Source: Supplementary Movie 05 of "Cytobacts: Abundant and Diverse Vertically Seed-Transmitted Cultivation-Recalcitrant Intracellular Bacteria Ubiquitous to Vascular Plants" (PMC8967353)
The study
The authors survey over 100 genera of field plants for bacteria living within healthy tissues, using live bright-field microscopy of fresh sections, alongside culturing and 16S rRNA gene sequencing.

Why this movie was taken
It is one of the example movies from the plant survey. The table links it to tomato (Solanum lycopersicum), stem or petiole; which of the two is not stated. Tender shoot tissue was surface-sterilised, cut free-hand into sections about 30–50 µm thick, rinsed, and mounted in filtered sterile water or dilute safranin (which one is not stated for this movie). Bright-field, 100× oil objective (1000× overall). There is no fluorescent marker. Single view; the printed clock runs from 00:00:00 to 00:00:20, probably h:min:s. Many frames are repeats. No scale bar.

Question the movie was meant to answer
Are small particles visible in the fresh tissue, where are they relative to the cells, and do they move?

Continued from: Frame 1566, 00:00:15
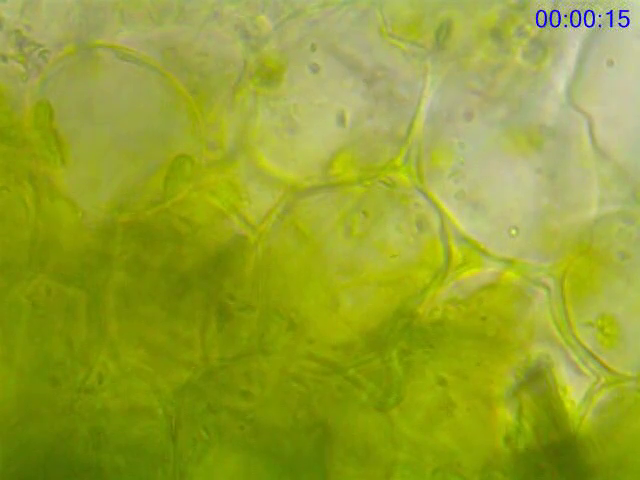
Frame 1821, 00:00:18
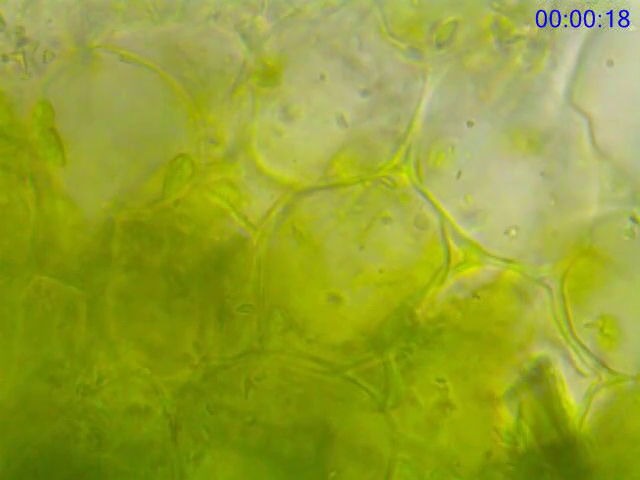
The particles turn freely, and for the last second and a half of this interval the tissue around them is steady, which makes this the cleanest evidence so far for suspension in fluid. In the pale cell across the shared wall, one oval particle swings from upright through slanted to crosswise in about 0.8 s, then tilts back toward upright over the next second or so. A slight focus drift accompanies the first swing, but it has ended before the particle tilts back, so refocusing cannot explain the return. In the large cell, short rods near the wall corner regroup from a loose column into a crossed cluster, then an upright pair that fades, while a separate rod below them turns from slanted to nearly upright. Neighbours turn independently and none makes a sustained run, which fits Brownian tumbling of bacteria or freed organelles better than streaming or swimming.

The particle by the curved wall stays put. The rod at the granular body's edge also keeps its place while loose particles nearby tumble, so it is firmly held. In the green tissue, walls sharpen around a small triangle, probably an intercellular space where cells meet.

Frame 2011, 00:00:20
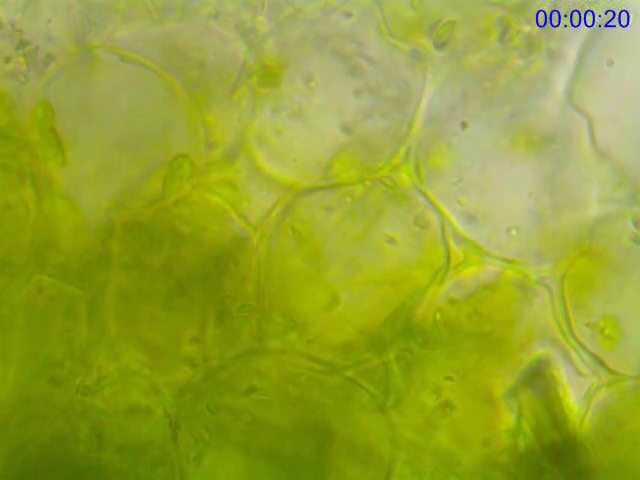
The particles end the movie still moving freely in fluid, while the walls and chloroplasts hold their places and show no streaming. In the large pale cell, a small dark rod near the side wall gives way to a clear oval that stands nearly upright, tilts and then fades, probably one particle tumbling and drifting out of depth. A dark dot farther in wanders rather than staying tethered: since about 00:00:16 its mean squared displacement has doubled from one second to two, as free diffusion predicts, and it spreads into a softer disc as its depth changes. A smaller dark particle toward the far side wall reverses direction twice yet ends most of a chloroplast's length from where it began. In the rounded green cell beside the triangular space, a short particle wanders locally and sharpens into a slanted oval. None makes a sustained run, so Brownian motion remains enough.

Some particles are held: the one by the curved wall moves over a hundredfold less by the same measure, and the rod at the granular body's edge keeps its place. Loose, short-rod particles are clear; whether they are bacteria, and inside intact cells, would need a specific label and depth-resolved imaging.

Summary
These are thin-walled, green ground-tissue cells of a tomato shoot. Chloroplasts line the walls around pale interiors, as in vacuolated parenchyma, though some cells may have been cut open. Walls and chloroplasts kept their places for 20 s, with no visible streaming.

Small oval to short-rod particles behaved differently. From the start they changed angle and spacing independently, and at 00:00:04 one rod swung back and forth at one spot. Near 00:00:07–00:00:08 focus revealed crowds of rods on both sides of a shared wall. At 00:00:11–00:00:12 a different depth showed the wall lining and its chloroplasts; the last rods lay across or outside that wall before fading. The rods returned at 00:00:13. From about 00:00:16 to the end, focus was nearly steady and particles still turned and wandered, the cleanest sign of suspension in fluid. One tracked dot's mean squared displacement doubled from one second to two, as diffusion predicts, while the particle by the curved wall moved over a hundredfold less. Brownian motion explains the loose particles, and I saw no sustained run.

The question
The movie answers partly. Small particles are clearly present (00:00:00, 00:00:07, 00:00:13, 00:00:20), and many move. The best evidence is rotation and local wandering at 00:00:04 and 00:00:16–00:00:20; a few particles are held. Directed swimming is not shown.

Their position is only partly resolved. They appear within cell outlines, near walls and beside chloroplasts. At 00:00:11–00:00:12, however, the row along the large cell's side lies outside its sharp wall and the last far-end rods lie across or beyond it, so some are probably between cells or in a neighbour. In banana sections, similar Brownian-like particles were read as bacteria, yet they seemed most abundant in cells that had been cut or disturbed (PMC4038436). The movie cannot establish that these are inside intact cells, or that they are bacteria rather than mitochondria or organelle fragments.

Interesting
1. Loose and held particles coexist. The particle by the curved wall stayed put, and a rod stayed at one edge of the granular, probable chloroplast, in the same place and crosswise pose at 00:00:03–00:00:06 and again at 00:00:15–00:00:20. This could mean adhesion, trapping in residual cytoplasm, or, for the rod, a projection of the chloroplast itself; chloroplasts can extend tubular stromules (PMC5815851). I am sure both were held whenever in focus, less sure what they are. Fixed-focus tracking with a bacterial DNA or FISH label, a membrane dye and a stroma marker would test it.

2. Chloroplasts showed no streaming. Three that could be followed shifted by less than a tenth of their length, whereas organelles in living Nicotiana cells can average about 0.6–1.5 µm/s (PMC4591342). The cells may have been damaged by cutting, or their chloroplasts may be anchored or slow. The lack of visible movement is fairly certain over 20 s; its cause is not. Viability staining, plasmolysis and longer recordings, with an actin inhibitor if streaming appears, would separate these.

3. A round refractile body (00:00:11) and a small reddish body lie near wall junctions. They could be an oil droplet or starch grain, and a carotenoid-rich or safranin-stained granule, though the reddish tint changes with focus and may be partly optical. Their presence is clear, their identities are guesses. Nile red, iodine, polarised light and absorption spectra in unstained sections would help.

